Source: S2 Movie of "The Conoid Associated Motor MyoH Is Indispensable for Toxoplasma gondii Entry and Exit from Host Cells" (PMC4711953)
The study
The authors put the parasite's own MyoH gene under a tetracycline-regulated promoter (strain myoH-iKD), so that adding anhydrotetracycline (ATc) switches MyoH off. They then test what MyoH does in the cycle of this parasite, which grows inside host cells.

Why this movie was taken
It is the condition without ATc, so MyoH is still made, and is paired with a movie of the same strain after 48 h of ATc. It is an induced egress (exit from the host cell) assay; the text says egress was induced with the calcium ionophore A23187 (3 µM in the fixed-cell assay). When it was added relative to the first frame is not stated. Single greyscale transmitted-light panel, apparently DIC, no fluorescent marker. The label reads "MyoH-iKO - ATc". Host cells are probably human foreskin fibroblasts, as in the fixed-cell assay. Recorded at 2 frames per second; the printed clock (min:s) runs from 00:00 to 18:18; many frames are repeats. Scale bar 10 µm.

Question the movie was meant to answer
What do the parasites inside host cells do over time in the induced egress assay when MyoH is present?

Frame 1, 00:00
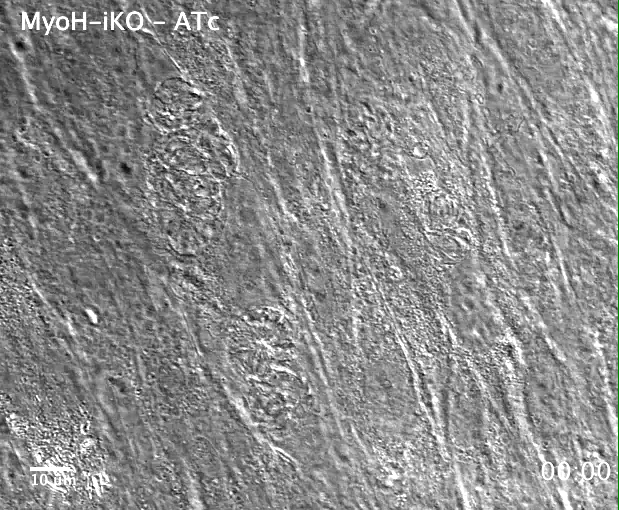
Toxoplasma tachyzoites are still housed inside parasitophorous vacuoles in a sheet of elongated host cells, probably fibroblasts. Large vacuoles are packed with crescent-shaped parasites, and a smaller group lies in a neighbouring area. The largest mass, over 40 µm long, is probably several vacuoles pressed together. The smooth area between the two big groups may be a host nucleus.

Within a vacuole, parasites divide repeatedly and stay nearly immobile until they leave. From other work, a calcium rise, which A23187 forces, activates parasite kinases that trigger microneme secretion. This releases the perforin-like protein PLP1, which helps break the vacuole membrane, and adhesins that span the parasite surface. Actin and myosin then pull these adhesins rearward, so the parasite glides out. MyoA supplies force along the pellicle, whereas MyoH sits at the conoid, the apical tip where that movement is thought to begin.

Without ATc, MyoH is made, so this is the control: can calcium-stimulated parasites become motile, breach vacuole and host cell, and disperse? For now the vacuoles look compact, with packed parasites and well-defined edges, and no clear dispersal around them. One frame cannot show whether parasites are already moving, or whether the ionophore has been added.

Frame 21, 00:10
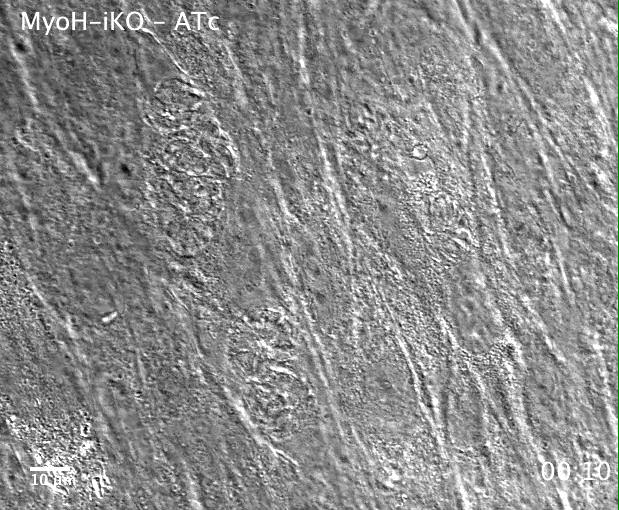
The parasites stay inside their vacuoles over these ten seconds. The two large groups keep their packed arrangement and outlines, and no tachyzoite crosses into the surrounding host cytoplasm. The smaller neighbouring group changes slightly in appearance, but the nearby host texture changes too, so a small focus shift explains this as well as parasite movement does.

The system therefore still looks like it is before egress. If ionophore is already present, the parasites are probably in the lag in which, from other work, calcium signalling drives microneme secretion and PLP1 begins to weaken the vacuole membrane. None of those steps is visible here, and parasites that had not yet been stimulated would look the same. This stillness says nothing yet about MyoH, because the motor's contribution would show only once parasites try to move.

The one clear mover, a short body outside the vacuoles, turns and drifts about 4 µm. It is probably a particle tumbling in the medium, not a gliding parasite.

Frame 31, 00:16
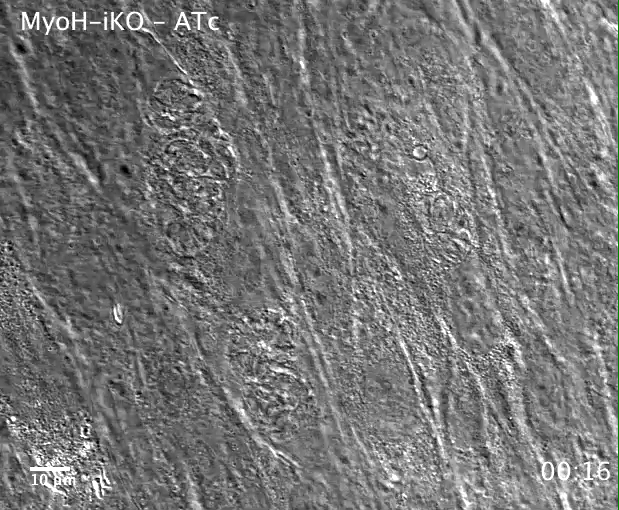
The parasites remain packed in their intact-looking vacuoles, so egress has still not visibly begun. Over these six seconds the lobed outlines of the large group hold, and individual parasite edges can be matched from start to end. The apparent softening of the smaller group comes while the whole field dims by about a tenth and host cells lose fine detail too, so it is not evidence of the vacuole membrane breaking down. The cause of the dimming is unknown. If the ionophore is acting, its effects are still confined to steps this contrast cannot show, such as calcium release or early microneme secretion.

The free body outside the vacuoles pivots through most of a right angle in about four seconds, then nearly stops, moving only about 2 µm overall. In other work, gliding tachyzoites usually cover about a micrometre or more per second, so passive tumbling still fits better. At roughly 4–5 µm long, however, it could be a stray tachyzoite seen at an angle, so the earlier particle reading should stay open.

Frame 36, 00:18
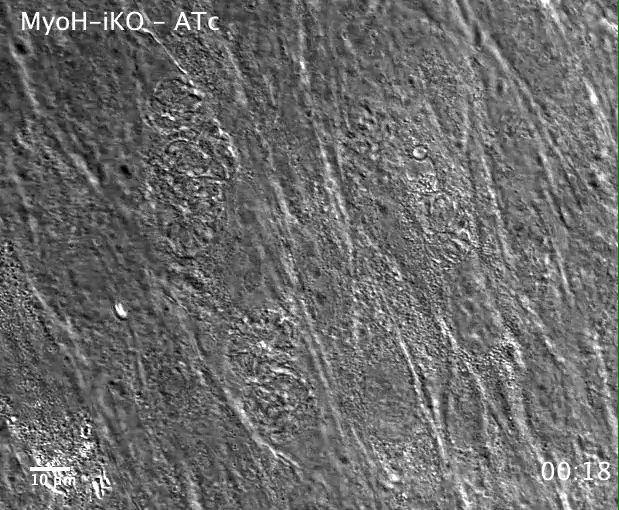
The parasites remain packed and held in their vacuoles, and egress has still not visibly begun. Over these two seconds the curved parasite edges and the lobed borders of the large group can be matched one for one, and the second packed group keeps its arrangement too. Two seconds of stillness adds little: it fits either unstimulated parasites or a lag before motility starts, and it cannot yet test MyoH.

Only the free body outside the vacuoles changes. It becomes shorter and brighter and shifts about 1 µm, as an elongated object would if it tipped partly out of the focal plane. It makes no sustained advance along its long axis, which would be the mark of a gliding tachyzoite, so passive rocking in the medium remains the likelier reading, though the step is too small to exclude a loosely attached parasite.

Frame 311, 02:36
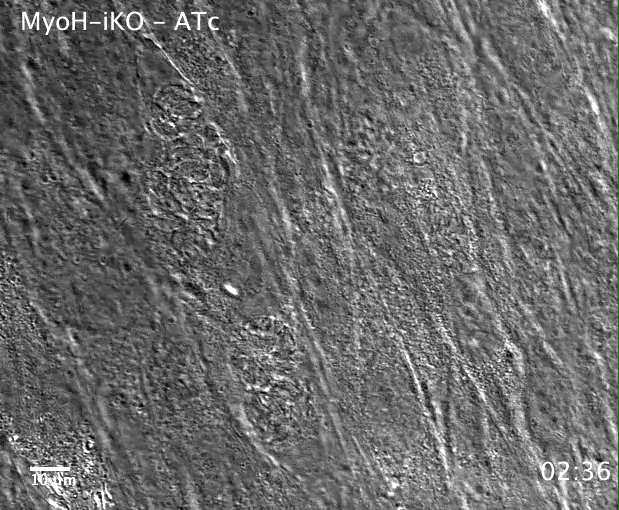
The vacuoles still hold their parasites after more than two minutes, so mass egress has not begun. Both large groups stay packed in place, and no tachyzoites spread into the host cytoplasm around them. Curved edges inside them look somewhat different, and the smaller group has faded, but host detail changes too. A focus shift could therefore explain this as well as parasite stirring or early loss of the vacuole's membrane. In other work, ionophore usually drives egress within minutes, so the delay still fits a signalling lag or recent addition.

The free body outside the vacuoles now travels about 28 µm net, toward the gap between the two large groups. It curves into a crescent, then looks like a short rod. That makes a stray tachyzoite more plausible than my earlier notes allowed. Its average, about 0.2 µm/s, is slow for gliding, and it turns and advances unevenly, so medium flow could also carry it. Either way, it was already outside, so it is not evidence of egress.

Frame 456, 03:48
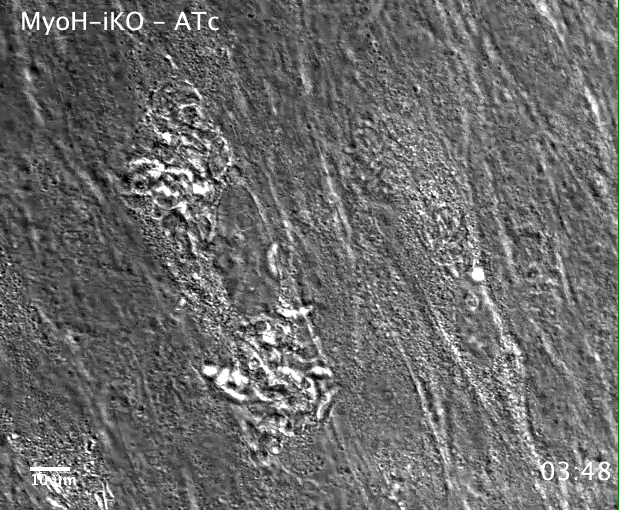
Egress has begun: the tachyzoites have become motile and are breaking out of their packed arrangement. The lower group still looks quiet at clock 03:00, but by 03:12 bright bodies appear at its margin, and by 03:24 some are elongated and project outward. By 03:48 this group has spread from about 20 to over 30 µm across. The upper group follows roughly 12 s later, while its small, rounded vacuole at the far end stays more compact. In the neighbouring cell one bright body appears at the edge of the still packed third group by 03:18, before the upper group has changed much.

The near-synchrony, across two host cells, suggests a shared calcium trigger, with vacuoles crossing the threshold separately. Loss of smooth outlines probably reflects vacuole rupture, perhaps helped by PLP1, though the membrane itself is not resolved.

The smooth area now shows a sharp border and nucleolus-like bodies, supporting a host nucleus; the cytoplasm beside it turns granular, probably from host damage. A crescent-shaped parasite lies along that nucleus, but wide dispersal has not occurred. The free body outside has meanwhile gone back about 13 µm toward where it came from, so one steady current cannot explain its path. MyoH-expressing parasites can therefore start moving; its specific contribution needs the +ATc comparison.

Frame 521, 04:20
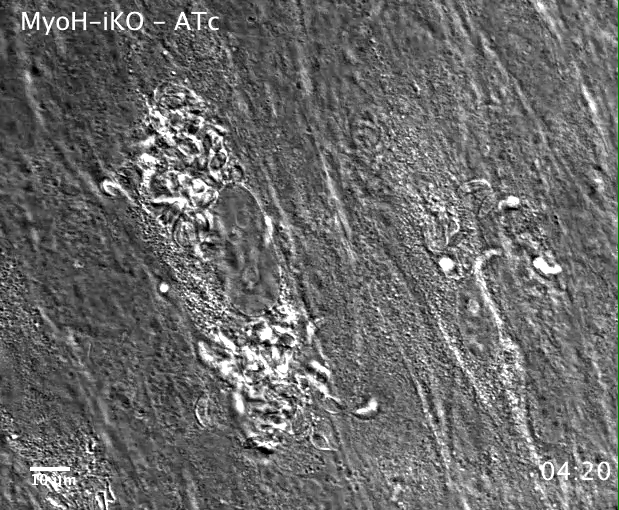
Individual tachyzoites are now leaving the clusters, though most still writhe inside them. At the lower group's margin, one parasite pokes outward by 03:52 and lies beyond the cluster by 03:58. It covers roughly 9 µm in ten seconds, within the usual gliding range, then stays nearly in place, a narrower strand still linking it to the group. It may be held at the host membrane or cortex, or this may be a pause with another parasite behind it. A parasite also protrudes from the upper group from 03:58, then hardly advances. The crescent beside the host nucleus slides about 7 µm along the nuclear edge, mostly before 04:04.

The third group, packed in my last note, now comes apart: curved bodies separate from about 03:58, and by 04:16 bright ones lie some 15–25 µm from it, in the area alongside. Its vacuole has therefore probably opened, or a second vacuole beside it has; out-of-focus shadows there before the bodies sharpen favour the latter for some. Whether any has crossed the host membrane is not resolved. This supports a shared calcium trigger with staggered responses. The bursts and pauses fit actomyosin gliding interrupted by obstacles, but cannot separate MyoH's contribution from MyoA's.

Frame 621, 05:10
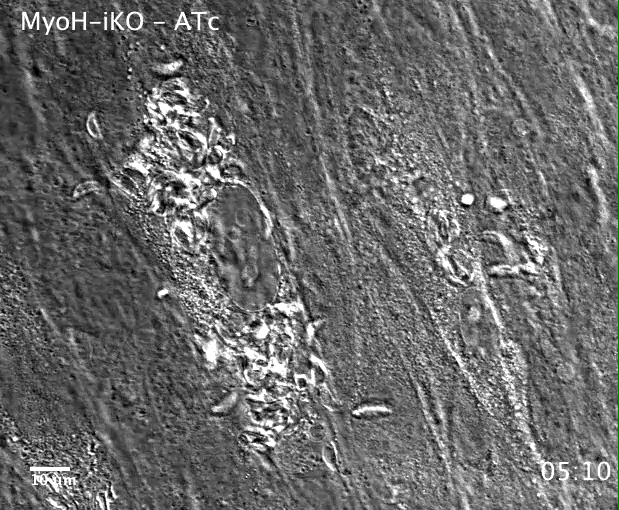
Egress continues as a slow trickle: a few tachyzoites work free of the clusters one at a time, while most keep writhing inside. From the upper group, the parasite already at its side moves out another 6 µm or so. A second lies free beyond the same side by 04:54, and a third clears the far end by 05:02. That end held the small vacuole that had stayed compact, so it has probably opened too.

Below, the outlying parasite loses its connecting strand by 04:36, then pivots almost in place. It is now separate, but leaving the cluster has not led to sustained gliding; these parasites may be stuck to host surfaces or beneath an intact host membrane. In the neighbouring cell, the parasites already apart keep turning among themselves. A further cluster in that cell, quiet until now, probably begins to stir from about 04:40, well over a minute after the others, so activation there is more staggered than the first responses suggested.

The free body repeatedly turns, appearing end-on, crescent-shaped and rod-like at almost one spot. That fits a tachyzoite attached at one end and twirling, though passive rocking remains possible.

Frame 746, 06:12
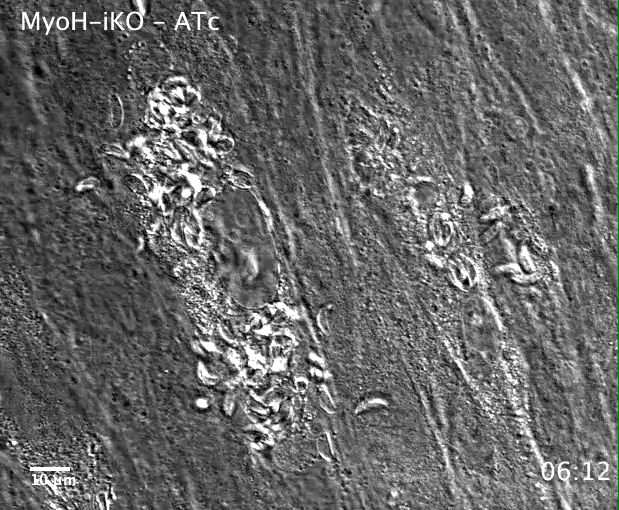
Egress continues parasite by parasite, and MyoH-expressing tachyzoites make short bursts of travel rather than scattering. The parasite that had cleared the far end of the upper group now glides away from it, covering about 9 µm between 05:16 and 05:20, roughly 2 µm/s and well within gliding speed, then slows and halts near the edge of view after 05:32. By 05:52 another leaves the upper group over the host nucleus, advances about 8 µm in ten seconds, then nearly stops. It is blurred, so it probably lies above or beneath the nucleus, not inside it. At the lower group, one parasite separates from the nucleus-end margin by 06:02.

Elsewhere, escapees mostly turn or bend in place, and one beside the upper group shifts back about 7 µm. Intermittent motor engagement or weak substrate grip could both explain these stalls.

The free body travels about 14 µm along the host cell toward the upper group, mostly after 05:32, further favouring a tachyzoite. In the neighbouring cell, crescents now become distinct in its second, late cluster too, but none is seen to leave.

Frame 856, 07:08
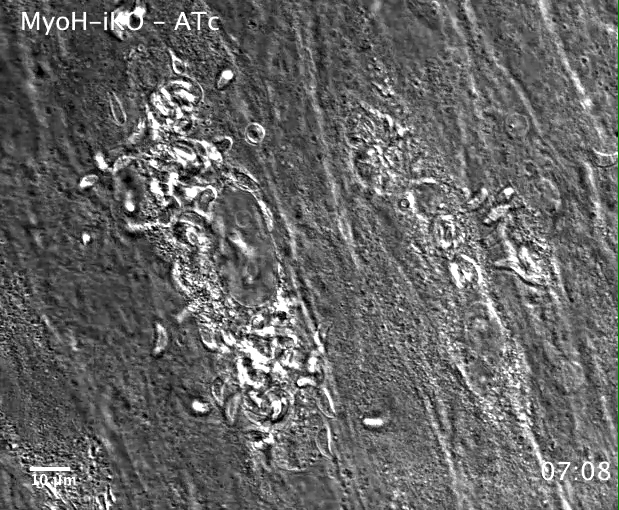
Egress is speeding up, and MyoH-expressing tachyzoites now leave the two main groups from several sides, so they are not all using one exit hole. The clearest exit is a dash from the upper group: a parasite breaks out of its side at about 06:58 and glides past the far end, covering over 20 µm by 07:08. At more than 2 µm/s this is vigorous gliding, so motor output and grip can both be good right after exit. Another protrudes from the nucleus-side flank by 06:40 and is free by 06:58, and a third clears the far end by 07:08. A crescent peels off the lower group and curves outward about 14 µm, mostly after 06:32. At roughly 0.4 µm/s this is slow for gliding, but the curved path fits active circular gliding better than drift.

A petal-like rosette beside the host nucleus keeps its arrangement until 06:48, then breaks up by about 07:04. Curved bodies then appear along the granular cytoplasm, so parasites are probably moving through the damaged host cell or along its surface.

The free body leaves the host edge and moves about 12 µm outward. On the way a parasite reaches out of the upper group and touches it at about 06:42, then seems to draw back. The parasite over the nucleus mostly pivots in place, and the neighbouring cell's parasites rearrange, with little clear dispersal.

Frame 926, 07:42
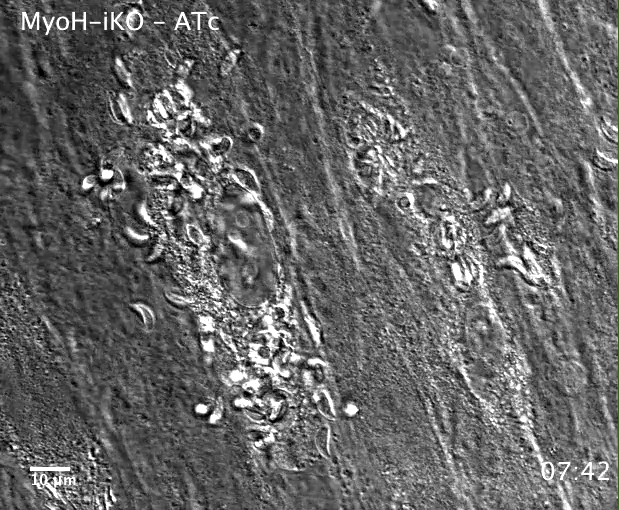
The upper group is now emptying from its side as well as its far end: MyoH-expressing tachyzoites file out along the host cell's edge, leaving granular cytoplasm where parasites had been packed beside the nucleus. Several crescents peel away from this flank from 07:32 and line its margin by 07:42, while others gather into a petal-like cluster around the earlier escapees from 07:24. Because these parasites assemble after leaving, the cluster is not an intact vacuolar rosette. They may share an exit route and then attach nearby, though the opening itself is not resolved.

Two more parasites come out side by side near the far end by 07:20, and a second body joins the outlying one beside the lower group by 07:42. After the fast dash of the last interval, travel is limited again: the crescent outside the lower group turns and shifts only about 7 µm, roughly 0.2 µm/s. Exit is therefore outpacing dispersal, perhaps because grip on the host surface varies. The neighbouring cell's parasites rearrange within their vacuoles, with no clear new escape.

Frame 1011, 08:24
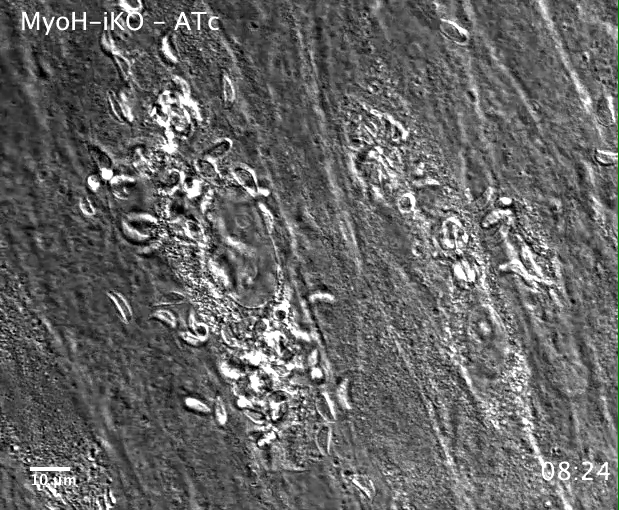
MyoH-expressing tachyzoites keep leaving, and the lower group now opens on several sides. One parasite starts out from within it at about 07:58, slips past a stationary neighbour at its far end from 08:04, and has covered about 22 µm by 08:16, when it halts. At roughly 1.2 µm/s this is another clear sustained glide after the dash from the upper group, so poor grip cannot be limiting every escapee; local contact, or each parasite's own motor activation, probably varies. Another parasite works out of the flank facing the neighbouring cell and is free by 08:18. On the opposite margin, several pull outward from 07:50 and then twist around one another, gaining little ground.

The upper group releases at least one more crescent from its far end by 08:04. Most of its earlier escapees pivot or shift only a few micrometres. A parasite entering at the edge of view late on moves about 7 µm, but its origin is unknown.

The host nucleus keeps its outline despite the emptied, granular cytoplasm. The neighbouring cell's parasites still rearrange without clear escape, so exit timing differs strongly even under what is probably one shared trigger.

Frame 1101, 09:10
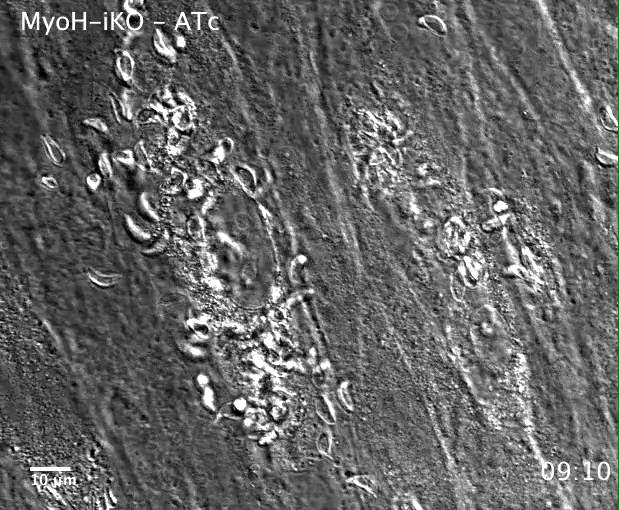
MyoH-expressing tachyzoites keep leaving, and two now emerge from almost the same place on the lower group's margin beside the host nucleus. The crescent already outside stays there until about 08:48, when a second body appears behind it; by 08:56 the first has shifted about 7 µm along the host edge and the second occupies its former place. They probably share a local opening or path.

The petal-like cluster beside the upper group is starting to disperse: one parasite lies well outside it by 08:48, then slows, and a smaller-looking body ends about 11 µm from its earlier position. Nearby crescents swing with one end still against the granular cytoplasm, one briefly appearing end-on, as if attached by a pole.

A parasite beside the upper group heads back toward the host nucleus, so escape direction is not fixed. Another, beside the lower group, fades to a faint outline; defocus, slipping beneath the host cell or loss of contents are possible. The neighbouring cell's parasites still shift without clear dispersal.

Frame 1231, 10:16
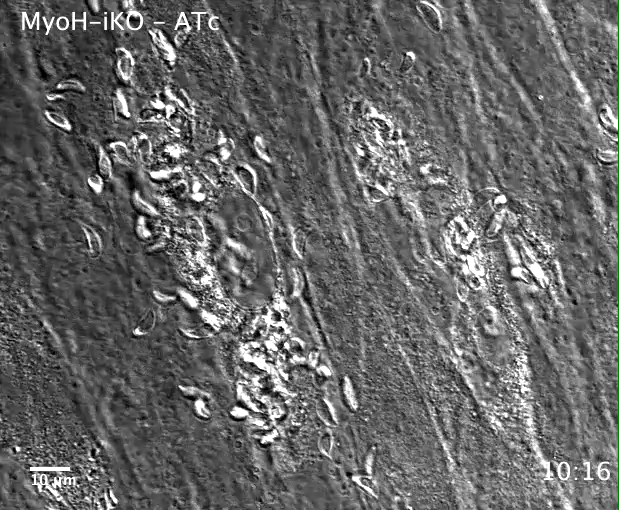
MyoH-expressing tachyzoites keep leaving, and the neighbouring cell now sends out its first clear parasite. A strongly curved crescent slides out of the end of its upper cluster from about 09:14 and is some 12 µm beyond by 09:24, about 1 µm/s, then stops and tips end-on as the other escapees do. A second, fainter body works out of the same end and lies just beyond it by 10:16. Parasites here can therefore glide out as well, several minutes behind the first cell; the membrane they cross is not resolved.

Two parasites leave the lower group's nucleus-side margin, mostly between 09:20 and 09:32, reach about 10 µm out, then mainly turn in place. Two more extend behind them by 10:16, supporting a shared route and exposing more granular host cytoplasm. Another parasite frees itself beside the upper end of the nucleus by 09:32, then moves little.

Along the upper group's flank, crescents curl nearly into rings and straighten without advancing, so motor activity without productive traction is likely. A former member of the petal-like cluster creeps about 12 µm outward, roughly 0.2 µm/s, further loosening it. The burst-then-stall pattern persists, whatever its cause.

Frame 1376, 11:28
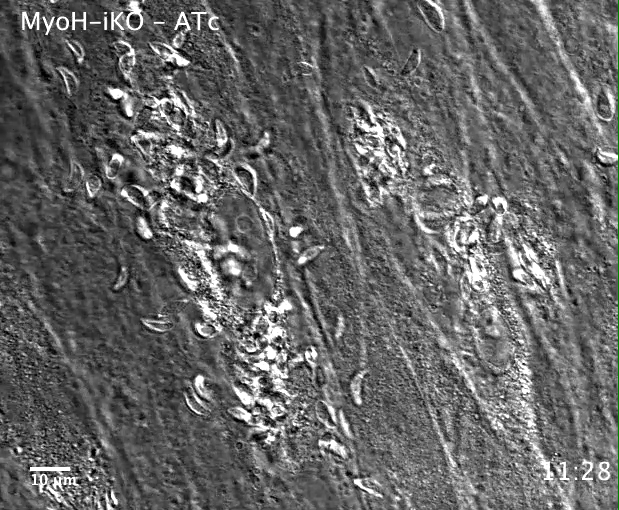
MyoH-expressing tachyzoites keep gliding outside the host, but mostly slowly, and some travel back along the cell they left. The isolated crescent beside the host nucleus advances about 16 µm toward the upper group's escapees, mostly after 10:28, averaging roughly 0.2 µm/s. Its sustained, stepwise course makes active gliding more likely than drift, though flow is not excluded. Another escapee creeps about 12 µm from the lower group's nucleus-end margin, while its neighbour pivots nearby. A faint thread running from this neighbour to the host edge may be membrane or adhesive material.

On the opposite margin, one parasite has probably come free by 10:52. The pair beside the nucleus swings outward, one end appearing brightly end-on by 11:28, consistent with attachment by a pole.

In the neighbouring cell, a curved outline and two end-on bodies appear between the clusters only by 11:28, suggesting renewed parasite movement, but no escape from there is seen. The first host's nucleus still keeps its outline.

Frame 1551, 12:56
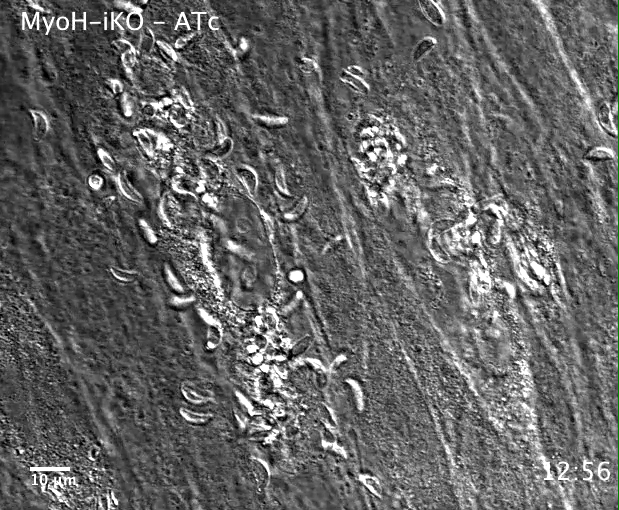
Egress continues as the lower group visibly thins, and a fresh exit path opens at its junction with the host nucleus. MyoH-expressing tachyzoites appear on the side facing the neighbouring cell by 12:12, with several there by 12:26. A sharp crescent crosses the lower nuclear outline at 11:56 and is gone by 12:12, so parasites are probably slipping over or under the nucleus. Another crescent projects from the group's far end by 12:56.

Dispersal is improving. One escapee beside the upper group creeps steadily outward about 24 µm (0.3 µm/s). A parasite from the pair beside the nucleus follows, faster after 12:12 at roughly 0.5 µm/s. Such sustained, separately timed paths favour gliding over drift. The isolated crescent has reached the upper group's escapees, while another heads outward about 16 µm. In contrast, a round, bright body there stays put from 12:12, perhaps a parasite standing on one pole or rounded up.

The neighbouring cell's parasites shift substantially, but most remain inside it. A body lying just beyond its upper cluster probably darts about 8 µm toward the first cell by 11:44, then turns back and reaches the cluster's end again by 12:34, so escapees do not always move away from the cell they left.

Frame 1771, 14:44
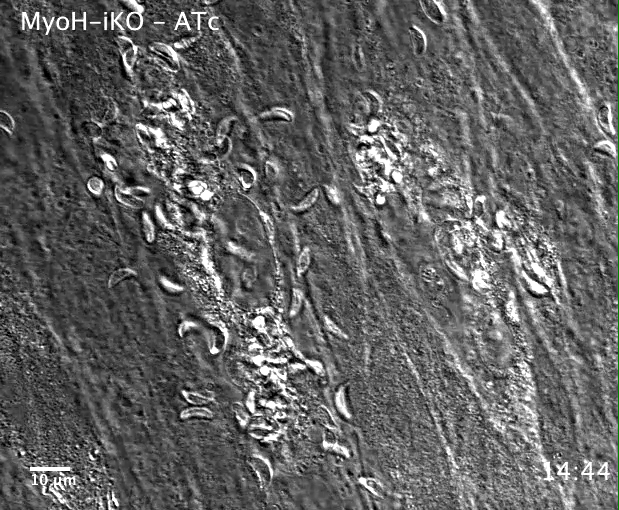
Egress has slowed: MyoH-expressing tachyzoites now mostly reposition along the host cells, and many still fill the lower group. The dispersal that seemed to be improving has not continued uniformly. One parasite in the gap between the two host cells creeps about 10 µm by 13:50, appears end-on at 14:08 and 14:26, then lies along the surface again. Beside the nucleus, a bright, round body keeps its place until it appears elongated by 13:32, supporting attachment by one pole. A different round body among the upper group's escapees has not elongated, so that one may be rounded up.

Near the neighbouring cell's upper cluster, the two outlying bodies separate by 13:32. One now lies faintly farther out, while a crescent sits at the cluster's end; it may have returned or be newly emerging. A parasite arches from the lower group's nucleus-end margin between 14:26 and 14:44, so exit has not stopped. Weak traction or fading calcium stimulation could explain the slowdown.

